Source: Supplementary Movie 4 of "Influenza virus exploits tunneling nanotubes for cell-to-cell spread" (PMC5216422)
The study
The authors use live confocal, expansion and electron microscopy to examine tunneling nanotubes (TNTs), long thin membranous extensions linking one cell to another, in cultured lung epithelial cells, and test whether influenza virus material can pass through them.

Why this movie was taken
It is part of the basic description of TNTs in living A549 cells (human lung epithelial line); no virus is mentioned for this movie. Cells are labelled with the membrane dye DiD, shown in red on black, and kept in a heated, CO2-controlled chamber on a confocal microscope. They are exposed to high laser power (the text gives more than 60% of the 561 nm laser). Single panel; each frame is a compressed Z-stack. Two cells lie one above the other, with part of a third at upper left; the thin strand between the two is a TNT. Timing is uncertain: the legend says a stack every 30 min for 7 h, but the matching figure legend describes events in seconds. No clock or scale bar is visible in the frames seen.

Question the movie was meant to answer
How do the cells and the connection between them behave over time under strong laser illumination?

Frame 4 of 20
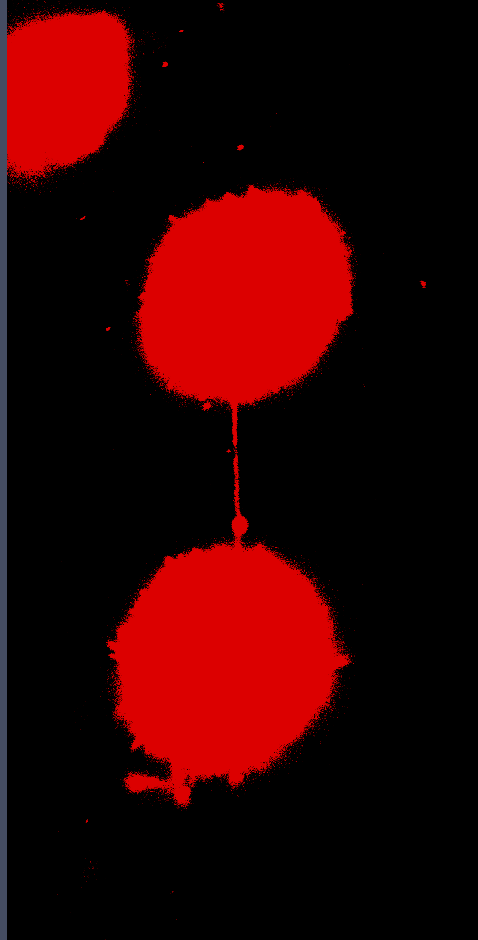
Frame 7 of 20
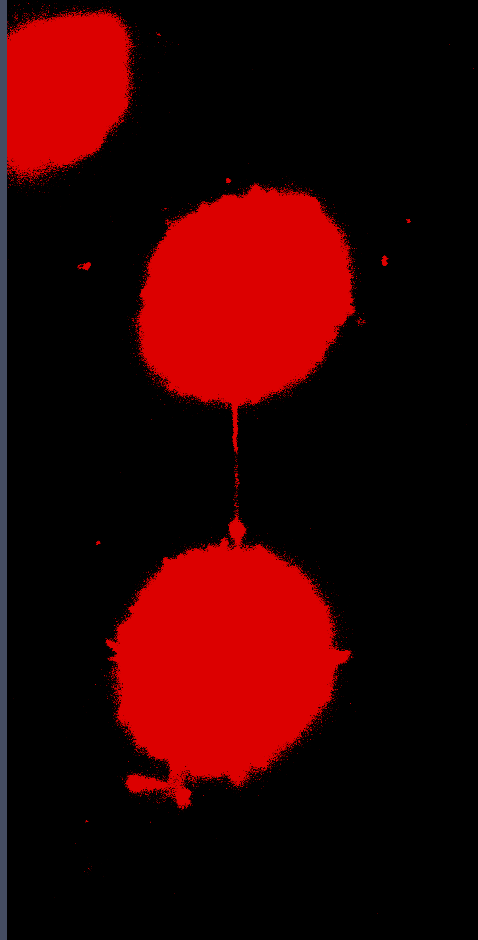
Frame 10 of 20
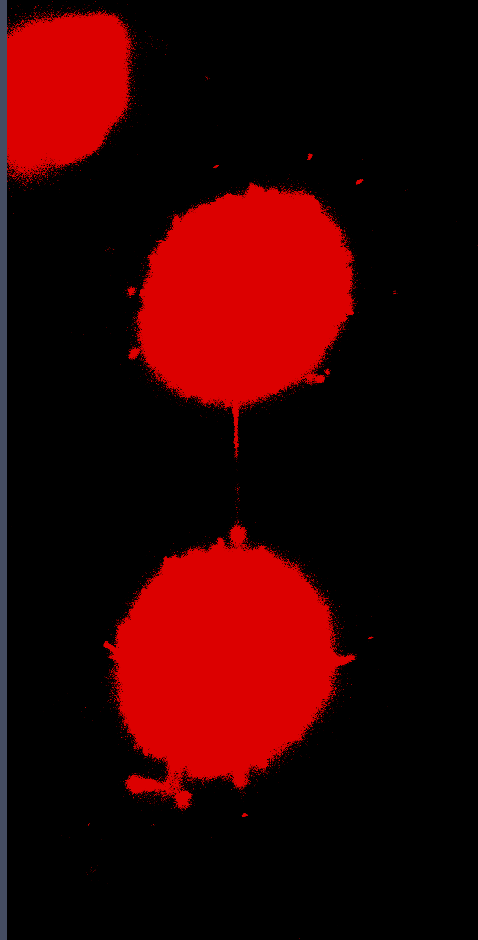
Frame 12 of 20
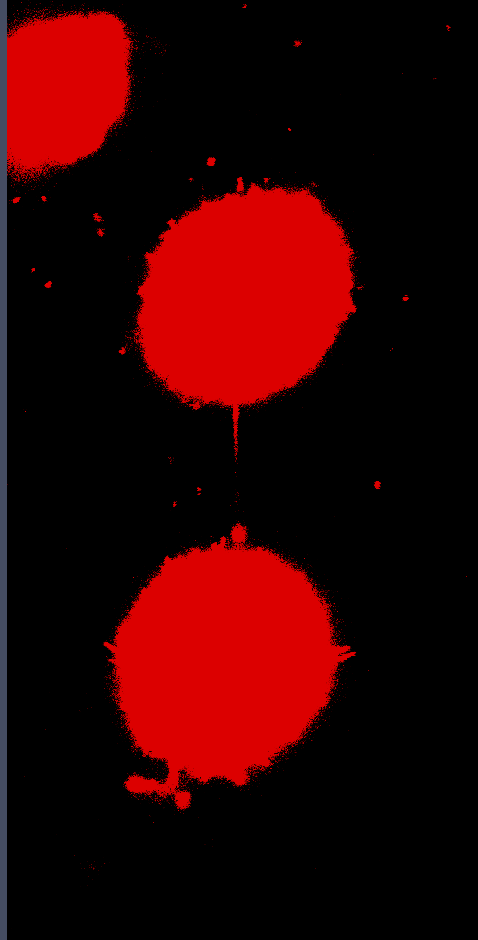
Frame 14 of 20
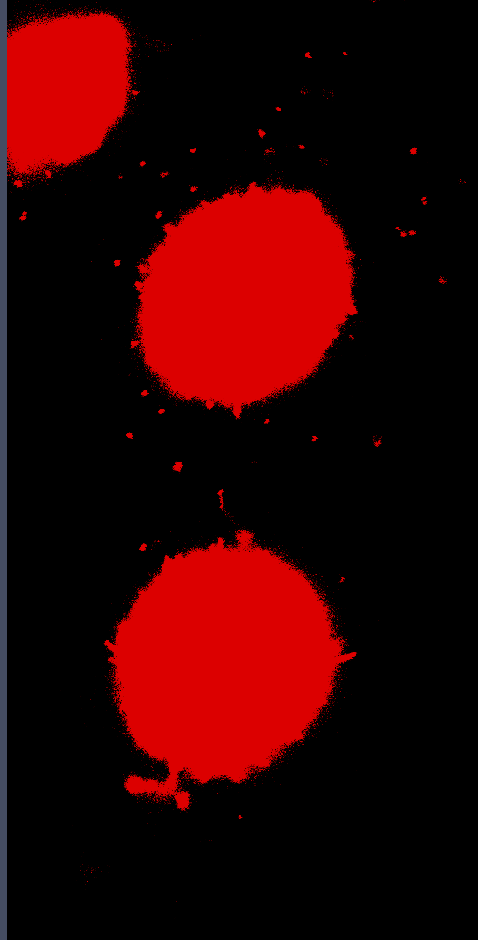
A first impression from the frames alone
The tether behaves as two different segments joined at one site, suggesting an end-to-end composite rather than one uniform tube. Seen: signal is lost first at one site, and the step there stays sharp through about frame 10. The root-side stretch stays solid while everything on the swelling side thins to specks. A uniform tube that bleaches or drains should fade smoothly or bead along its length, not switch at one persistent boundary. Established: connections between cells can be open-ended or closed, and can form from protrusions of one or both cells. Inference: the step may be where a protrusion from each cell met, or where an internal actin core ends and bare membrane begins. Each segment would then have its own calibre and fragility. Clipped display could sharpen the step, and local tilt remains possible.

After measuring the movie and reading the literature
Laser-damaged cell bridge fades on one side
In the one bridge filmed between two lung cells under a strong laser, a narrow or dim spot was visible before any damage, the stretch on one side of it then faded far more than the other, and the bridge broke; the movie does not show why, or that the bridge was made of two joined pieces.

This rests on one tube. The tests that would decide its structure (unclipped brightness, an actin label, two membrane labels, more laser-damaged tubes) cannot be run on these files, so the cause is untested.

In the movie a thin bridge joins two A549 cells, with a swelling near the lower one. Matching to Fig. 1e gives about 2 s per frame. The first reader saw a site where the bridge changes from solid to faded and proposed two segments joined end to end.

The site is real in 1 of 1 tube. In all of frames 1-4, before the fading, it is a narrow or dim spot of 1.4-2.3 px lit width in a bridge otherwise about 4.3 px wide; the next narrowest place is at least 3.0 px. The two sides begin close (4.4 and 4.0 px) and diverge: by frames 9-11 the upper is 3.4 px and the lower 0.1-0.5 px. A common fade cannot do this, and distance from the nearest end does not explain it.

Several measurements go against the description. The boundary moves: its upper edge travels 13 px towards the lower cell, the lower gap edge 36 px and the swelling 10 px. It is sharp in 5 of 6 frames from 4 to 9, broad in frame 10, and a taper later. The far part of the lower side fades as early as the part beside the site, so loss does not simply spread from it. The bridge breaks between frames 13 and 14; a bent remnant stays on the swelling side, but the break point could not be located.

The leading explanation is one tense tube with a weak spot and unequal light damage or membrane loss on its two sides (about 45%), exaggerated by the clipped display. Bleaching with dye refill from the upper cell fits the broad pattern but predicts a far too gradual edge. No model reproduced the growing gap. An internal core ending or breaking at the spot is possible (about 20%).

The end-to-end composite is not supported (about 8%). Elsewhere in the paper both dyes run the whole length of one two-dye tube, and both mixed-label tubes in Fig. 2a are spanned by one colour. Those are other tubes, so this weakens the idea without excluding it.

The authors report the rupture and print stills showing the asymmetry, without describing it. That TNTs break, with strength depending on actin and cadherin, is known. What remains new is a description of one tube.

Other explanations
1. End of, or break in, an internal actin or microtubule core at the spot: about 20%. For: sharp edge, different fates. Against: other TNTs show fibres and both filaments along them; the edge moves. Untested here: no actin label.

2. Continuous tube, bleaching plus dye refill from the upper cell: about 12% alone, perhaps contributory. For: fits the coarse asymmetry about as well as two bleaching rates (RMSE 0.95 against 0.97 px; two rates plus diffusion 0.89; row noise about 0.58), and explains the whole lower side fading together. Against: predicts a 39-61 px transition where 5 of 6 frames 4-9 show 2.4-5.9 px.

3. End-to-end junction of a protrusion from each cell (the reader's idea): about 8%. For: different fates either side of a spot; two-rate models make a sharp edge. Against, in other tubes: both dyes run the whole length in 1 of 1 tube in Supp Fig. 2c; a single colour spans the gap in 2 of 2 mixed-label tubes in Fig. 2a iii-iv; tethers sampled in movie 3 carry red without clear matching green (noisy). Dye can spread, and these are not this tube, so it is weakened, not excluded.

4. Tilt or focus loss: about 5%. For: about 2 s per frame makes a full Z-stack doubtful, and the upper cell area grows 3%. Against: lower cell area spans only 0.5% and the swelling stays bright.

5. Uniform global fade with fixed display: rejected by the matched windows. The rank reversal between spot and lower side is weaker evidence, as the edge moves through that window.

About 10% is left for causes not listed.

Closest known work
Nearest: PMC5216422 (opened, source) prints this same tube rupturing under the laser. What is left as new is only the description: a spot visible beforehand and strongly one-sided loss, in 1 tube.
PMC9551289 (passages opened): nearest independent work. HEK293 TNTs are breakable; F-actin dominates tensile strength, cadherin flexural strength; N-cadherin lies towards the tube end. Differs: load and drugs, not laser; no pre-existing mid-tube spot in passages read.
PMC6341166 (passages opened): neuronal TNTs are often bundles of open-ended tubes, with some tips ending in the bundle, which could give a calibre step. Differs: side by side, fixed or frozen, no rupture.
PMC5709493 (passages opened): gap junctions at TNT tips in HIV-infected macrophages, at the tube end rather than a third of the way along.
PMC13105407 (passages opened): review of open and closed-ended TNTs.
PMC9806176 (passages opened): cytoskeletal content varies between urothelial TNTs.
PMC7018976 (not opened, abstract opening): model of beads from local membrane heterogeneity.
PMC10711657, PMC5591308 (passages opened): no matching rupture sequence in passages read. Closed T-cell nanotube junctions are recalled from memory only.

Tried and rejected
Uniform fade: rejected by matched windows. Distance from either end: rejected by mirror windows. Bleaching plus diffusion alone: fits the coarse pattern but not the edge. A diffusion barrier at the spot: no better than root-fed diffusion (RMSE 0.95 and 0.91 against 0.92), so no clear support for a partition. Fade spreading outward from the spot: my earlier wording, dropped because the far lower window fades equally early. Total lit mass to locate the break: spoiled by thresholding and the cell edges. Step statistics on movie 2 tethers: noisy, distorted by background subtraction and passing spots. Automatic edges in frames 11-13: unreliable.

